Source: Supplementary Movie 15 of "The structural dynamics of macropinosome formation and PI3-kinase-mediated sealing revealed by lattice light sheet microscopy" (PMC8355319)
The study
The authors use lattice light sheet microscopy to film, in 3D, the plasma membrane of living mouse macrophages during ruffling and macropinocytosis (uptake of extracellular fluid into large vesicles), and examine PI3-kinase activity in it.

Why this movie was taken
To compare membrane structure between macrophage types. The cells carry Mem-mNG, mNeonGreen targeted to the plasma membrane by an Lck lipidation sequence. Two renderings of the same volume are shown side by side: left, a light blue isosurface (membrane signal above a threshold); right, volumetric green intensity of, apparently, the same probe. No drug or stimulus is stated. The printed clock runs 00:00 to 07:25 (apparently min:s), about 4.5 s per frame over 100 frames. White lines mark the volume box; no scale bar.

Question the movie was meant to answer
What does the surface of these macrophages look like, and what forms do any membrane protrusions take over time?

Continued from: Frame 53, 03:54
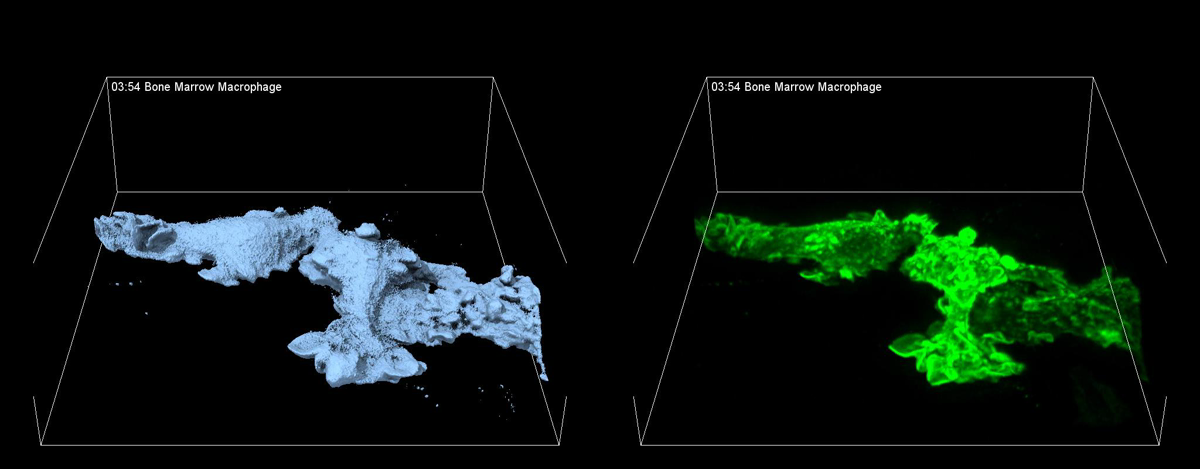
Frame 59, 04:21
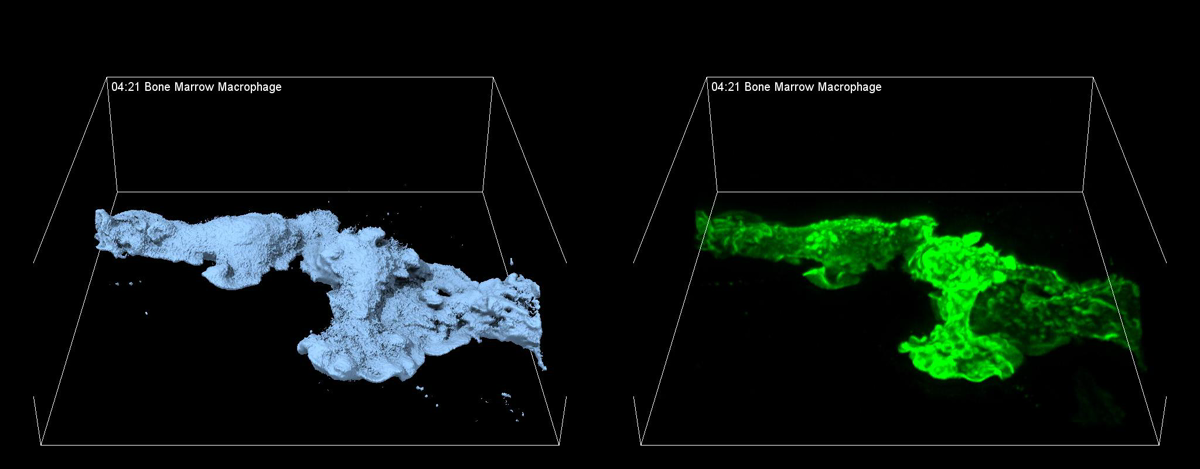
The bright macrophage's foot returns to spreading, so its break-up into ruffles was a brief pause. The pointed outer lobe shortens steadily and its cleft fills, while the front advances between the lobes. By 04:21 they have merged into one broad fan with a scalloped rim, strongly outlined by Mem-mNG. Actin assembly has probably resumed along the whole edge, reabsorbing membrane from the folds. That makes my suggestion of lost substrate grip less certain.

The dimmer cell also spreads: its edge pushes out a flap around a gap by 04:07, which shrinks and is filled by 04:21 as a smooth lip nearly meets the foot. The gap could be a real opening or very thin membrane below the surface threshold.

The long cell's compact flank spot fades and is gone by about 04:07 without travelling inward, which again favours a collapsed fold. The thin lip beside it extends and curves into an open scoop with a bright Mem-mNG rim, supporting repeated ruffling there. Its tip cup shallows into low folds without a resolved vesicle. The cap on the bright cell shrinks to a nub by 04:07, then regrows as a flatter ridge.

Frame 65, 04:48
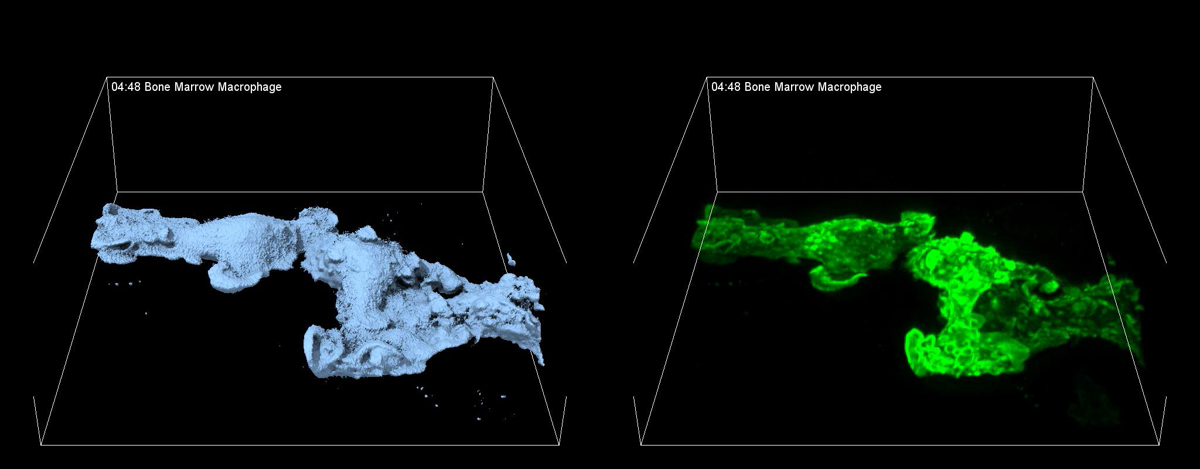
The bright macrophage's foot switches from spreading to cupping, so an edge that has just fanned out can quickly fold upward into curved ruffles. Its scalloped rim smooths and straightens by about 04:34, while the outer lobe swells into a rounded end. That lobe then dimples and becomes a deep hollow with a tall, strongly labelled rim by 04:48. Beside it, an arched fold rises from 04:43 around a second hollow. Actin assembly has probably turned from pushing along the substrate to lifting membrane off it. Both cups are still open, and the many Mem-mNG rings now in the foot could be folds or vesicles.

The dimmer cell's lip joins the foot's outline by about 04:34, then a step reappears as the edge there draws back. On that cell's far side, a flat sheet thickens into a rounded hood over a gap, with Mem-mNG outlining a small loop.

The long cell's flank scoop shortens but keeps its bright curved rim, and hollow folds reopen at its tip. The ridge atop the bright cell shrinks to a nub.

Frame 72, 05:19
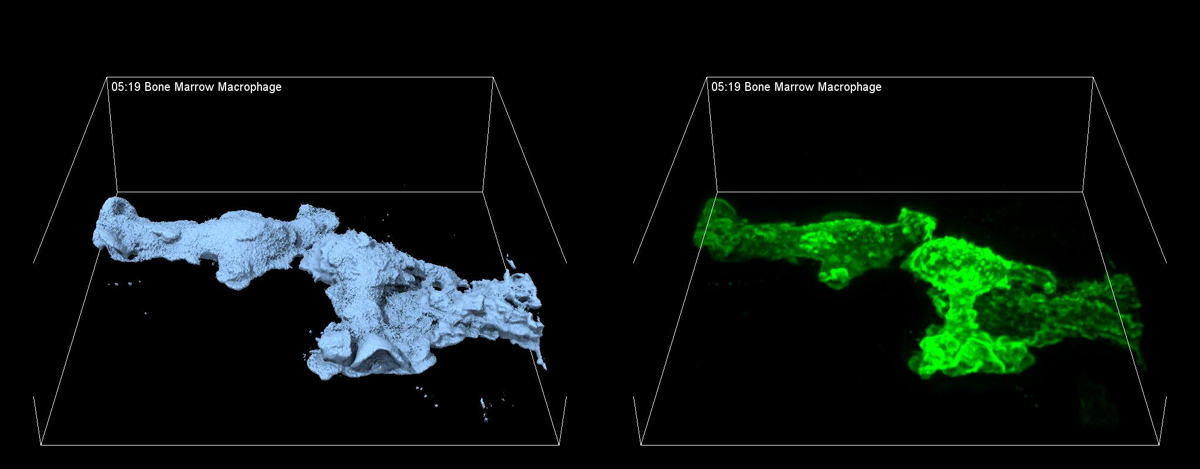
The bright macrophage's two foot cups diverge, so neighbouring ruffles on one edge can follow different fates. The outer cup's tall rim shortens and folds inward from about 04:57, and by 05:15 a blunt, rounded knob replaces its mouth. The lips may have met around fluid, but Mem-mNG is crowded inside the knob, so collapse remains possible. A low lobe spreads beneath the knob. The arched fold instead grows into a peaked, tent-like sheet by 05:06 and still stands over an open cavity at 05:19, its inner folds smoothed away. Sustained branched-actin support along its rim would explain this better than blebbing.

Between the two cups, a small Mem-mNG ring keeps its size and place throughout while the sheets around it change shape. A fold should change with them, so this is probably an internal vesicle, though not necessarily one made by either cup.

At the neck base, a flap swells by 04:57 and is reabsorbed by 05:10. The hood I assigned to the dimmer cell thins into strands around gaps; strong Mem-mNG continuous with the bright cell suggests it may belong to that cell. The long cell's flank scoop shrinks to a crumpled knob, while its tip folds merge into a rounded, hollow lobe.

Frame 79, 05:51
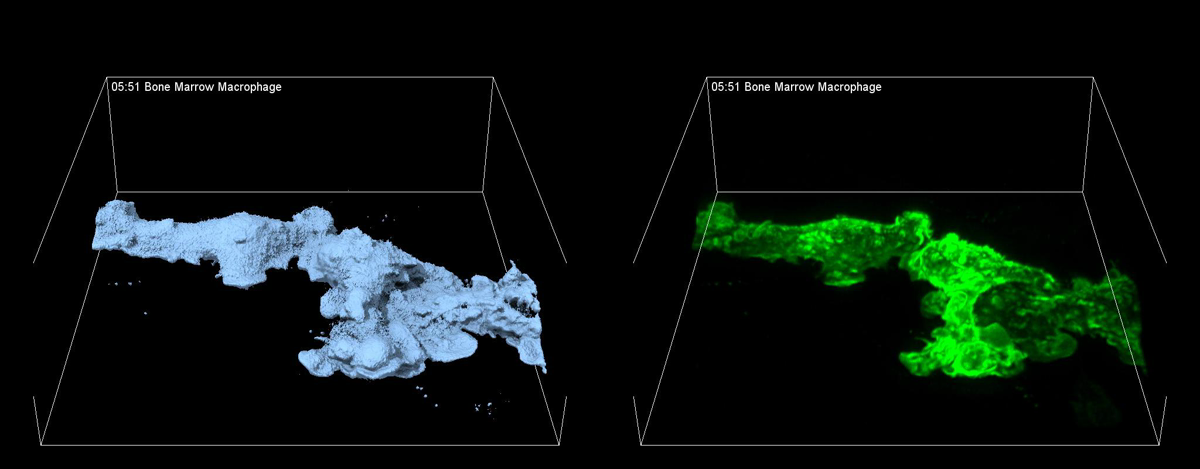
The bright macrophage's tent-like sheet now gives the movie's strongest candidate for cup closure. Its peaked rim lowers over the cavity from about 05:24, the mouth is nearly gone by 05:33, and a smooth dome above layered lips persists to 05:51. A collapsing ruffle should flatten, so the lasting swelling suggests trapped fluid. Mem-mNG closes into a complete, dim-centred ring there by 05:51; in another movie of this study, a cup named as a newly formed macropinosome leaves the same pairing of dome and closed loop. A pressure-filled bulge would look similar, so this is likely rather than proven. The neighbouring knob shrinks over its own crowded rings.

On the neck, a small flap appears by 05:33 and lengthens into an undercut lobe, so new ruffling starts as the cup shuts. The dimmer cell pushes out a flat tongue from 05:24 that widens into a smooth, rounded apron with weak Mem-mNG, most likely a lamellipodium driven by branched actin.

Near the long cell's tip, Mem-mNG traces a small ring beneath smooth surface from 05:28, well placed for a macropinosome inside the cell. The tip's hollow shrinks to low pits; by about 05:50 it ends in a flat face where the imaged volume cuts it, so its blocky shape is not biological. The flank knob broadens into a low lobe.

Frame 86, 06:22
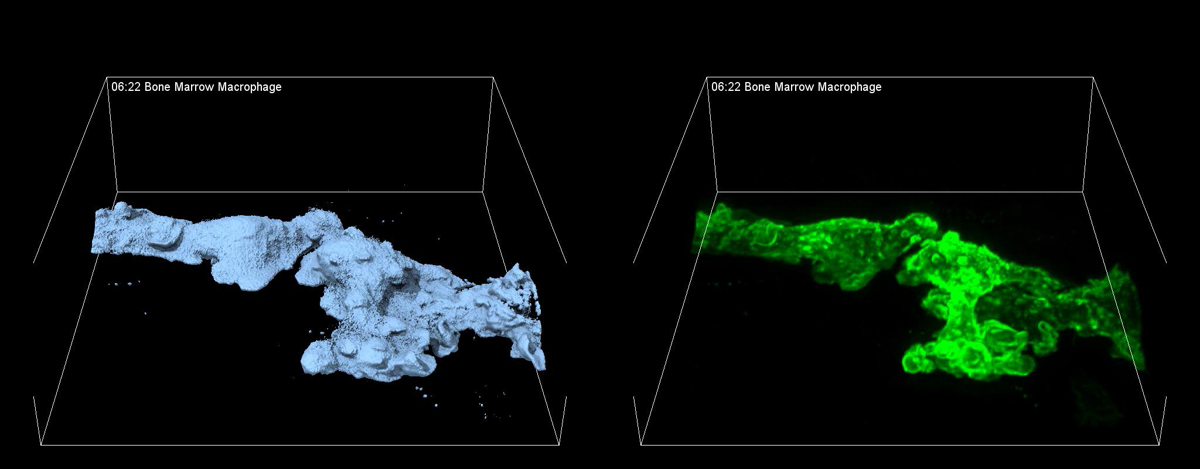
The dimmer macrophage's lamellipodium turns into a cup within about 20 seconds, as happened earlier at this cell's edge. Its apron stays flat until about 06:00, then draws back and curls upward, forming a rimmed hollow by 06:09 that narrows to small folds by 06:22. Probably the front loses adhesion while actin still supports its rim. No vesicle is seen leaving, so collapse fits as well as uptake. Next to it, a smooth sheet between foot and dimmer cell rises to a bright-rimmed fin by 06:00, then rolls into a broad lobe that Mem-mNG outlines as a loop.

The bright cell's dome swells slightly until 06:00, then sinks and creases, but the Mem-mNG ring beneath it stays complete and keeps almost the same width to 06:22. A bulge simply deflating should narrow its outline, so a macropinosome settling into the foot fits better, though this view cannot show depth. The foot's outer lobe rounds into a smooth bulb, while the undercut neck flap shrinks to a knob.

Near the long cell's tip, the small ring persists under smooth surface and a second rounded profile remains where the low pits closed over by 06:04, probably another small sealed vesicle. A cleft opens between the bright and long cells, suggesting their contact is loose. The long cell's flank lobe broadens, while a small curved ruffle rises behind the tip.

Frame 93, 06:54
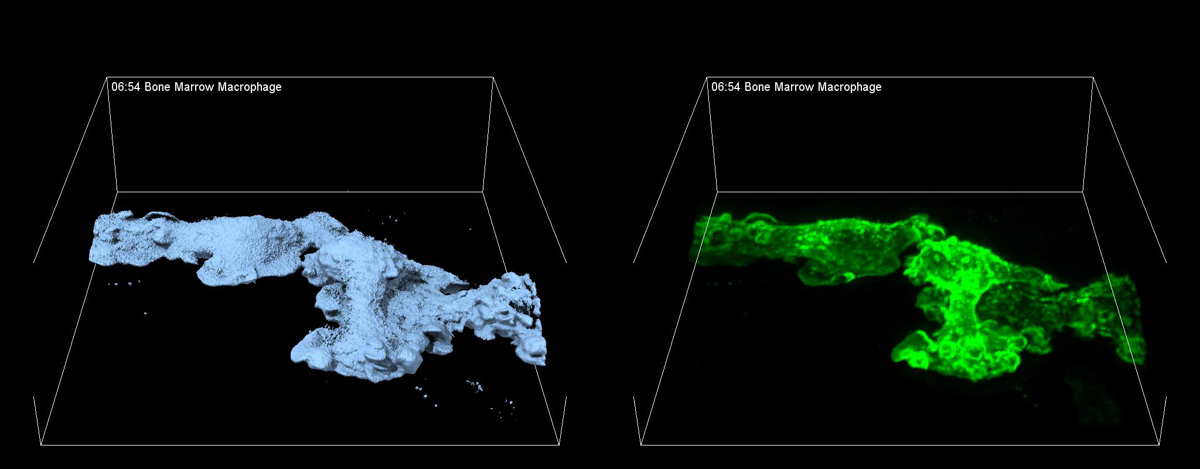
The long macrophage now spreads at its flank while ruffling at its tip, so one cell makes two kinds of protrusion at once. Its blunt flank lobe flattens and widens from about 06:36 into a broad apron with weak Mem-mNG and a brighter rim, as expected for a thin lamellipodium pushed by branched actin. Brief pits in its surface are probably membrane too thin for the threshold.

The curved ruffle near the tip rolls into a small cup by 06:31-06:36, then its mouth narrows and it shrinks to a knob by 06:54. This could be closure around fluid or collapse. Beside it, a thin arched sheet rises by 06:36, stands clear until 06:49 and then lowers, a shape that favours actin-driven ruffling over blebbing.

The bright cell's foot keeps evidence of sealed fluid. Where the first cup's knob stood, the surface is nearly flat by about 06:31, yet a Mem-mNG ring remains there to 06:54, which favours a macropinosome left inside. The former dome sinks to a lower block edged by small lips; its ring keeps its width to about 06:40, then a curved fold divides it, leaving a ring about half as wide. Behind the foot's outer bulb, which keeps its own rings, a thin sheet rises from 06:31 and borders a hollow by 06:54, so a new cup starts there. The dimmer cell's strands thicken into crumpled lumps.

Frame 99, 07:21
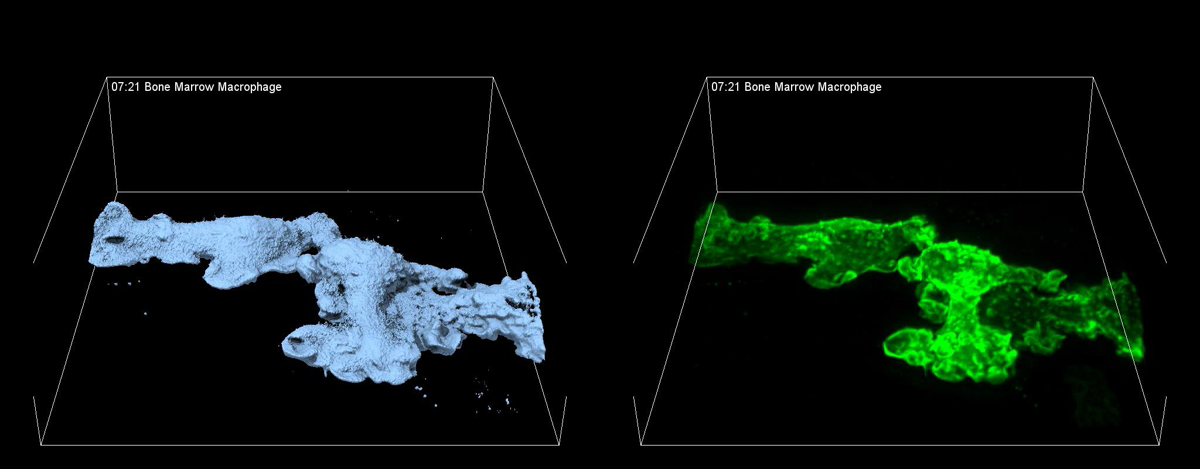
The bright macrophage ends the movie still making cups at its edge while the rest of its surface smooths. Behind the foot's outer bulb, the new sheet's rim rises around its hollow by about 07:03, then the mouth narrows and the lobe rounds out by 07:21. Mem-mNG traces it as one oval loop, but the mouth is still open, so actin-supported lips may be converging without having sealed. The last of the dome and the small lips on the foot's front sink by about 07:07, and the dome's ring is lost with them. The ring left by the neighbouring knob stays beneath flat surface, and a small ring lies at the base of the neck. The neck knob lengthens into a flap around a gap, outlined by a Mem-mNG loop.

At the dimmer cell's edge, an arched fold opens by 07:03, then creases into an angular flap, with no vesicle seen. The long cell's arched sheet disappears as its cut end rises into a rounded peak above a slit, and its flank apron narrows.

Across the movie, these macrophages form lobes, flat aprons, curved sheets and cups, mostly lasting tens of seconds, with almost no finger-like spikes. Mem-mNG rings that outlast their surface bulge favour some cups having sealed, though Mem-mNG alone cannot prove it.

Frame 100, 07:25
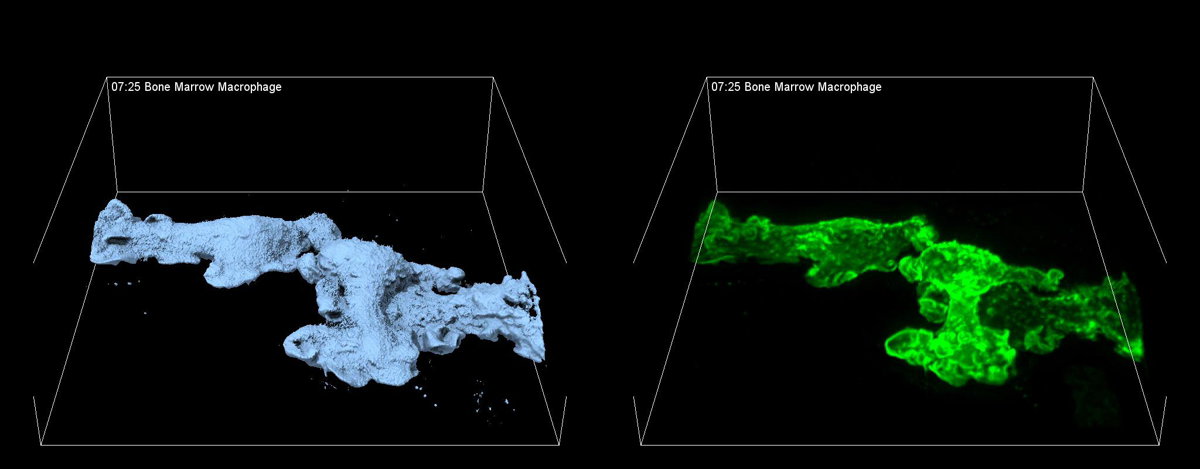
The long macrophage is still ruffling near its cut end as the movie finishes. In about 4.5 seconds, the low knob behind it opens into a small hollow beneath an arched rim, probably a new actin-supported ruffle curling into a cup. The nearby slit lengthens slightly, which could be a cup mouth widening or thin membrane falling below the surface threshold; a single step cannot tell.

The bright cell's outer foot lobe keeps a small, ragged opening, and Mem-mNG still traces its loop, so the movie ends before showing whether that cup seals. Its neck flap and the long cell's flank apron barely change, as expected for protrusions that usually remodel over tens of seconds.

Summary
Macrophages push their plasma membrane outward to spread, probe and drink; from other work, branched actin drives this, and PI3-kinase inhibitors block cup closure without stopping ruffling [PMC4179697]. Here probably three touching macrophages stayed largely in place while their edges remodelled, most protrusions lasting tens of seconds. Blunt lobes and short folds (00:00) gave way to curved sheets and open cups (00:36-01:07). The bright cell raised a broad canopy (01:39-01:48) that folded down by 02:24, while the long cell made a round cup whose mouth gave way to a smooth swelling (01:52-02:24). The bright cell's foot spread as a flat apron (02:46-03:09), broke into ruffles (03:54), fanned out again (04:21), then lifted into two cups (04:48). One shut into a knob by 05:15; the other became a tent-like sheet that lowered into a dome by 05:33. Mem-mNG rings stayed at both sites as the bulges sank (06:22-06:54), which favours trapped fluid. A new cup in the foot was still open at 07:25. Mem-mNG reports membrane position, so actin's role is inferred.

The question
The movie answers the question clearly for shape and partly for fate. The macrophage surface is uneven: smooth stretches, such as the long cell's middle, lie between crowded folds and lobes (00:00). Protrusions are blunt lobes, thin curved sheets (01:48), flat aprons (02:46-03:09), round or open cups (01:52, 04:48) and tent-like sheets (05:19), and they convert into one another within tens of seconds. Almost no thin, finger-like spikes appear, whereas RAW 264.7 cells in the companion movie bristle with them, so these primary cells ruffle mainly as smooth sheets without obvious supporting spikes. Some cups probably seal: a Mem-mNG ring remains in the foot after the surface above it has flattened (06:31-07:25), and small rings lie beneath smooth membrane near the long cell's tip (05:28-06:17). That is not proof, because Mem-mNG loops also fit folds or bulges and no vesicle was followed from an open cup deep into a cell. Thin membrane can fall below the surface threshold, so some holes may be false.

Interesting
1. Spreading edges turned into cups in both the dimmer cell (03:09-03:31, 06:00-06:09) and the bright cell's foot (04:21-04:48). Lost adhesion or redirected actin could lift a lamellipodium into a cup. I am fairly sure of the shape change, not the cause. Imaging actin and an adhesion marker with Mem-mNG, then varying substrate adhesiveness, would test this.

2. The long cell's flank ruffled repeatedly (00:36, 01:39-03:09, 03:40-05:06) before spreading (06:36). A lasting local signal could favour that site, but chance is possible with so few events. Mapping many protrusions against PI3-kinase lipid and active Rac reporters, with PI3-kinase inhibition, would test it.

3. Neighbouring cups seem to meet different fates. The flank ring (03:22-03:31) collapsed to a spot within about 10 seconds and vanished by 04:07, far faster than macropinosomes usually shrink in these cells [PMC9203271], so it probably failed. The foot's rings kept their place as the surface sank, so they probably sealed. Abortive cups could be a routine part of surface probing. My confidence is moderate, since the view gives no depth. Fluorescent dextran in the medium would show which cups trap fluid.

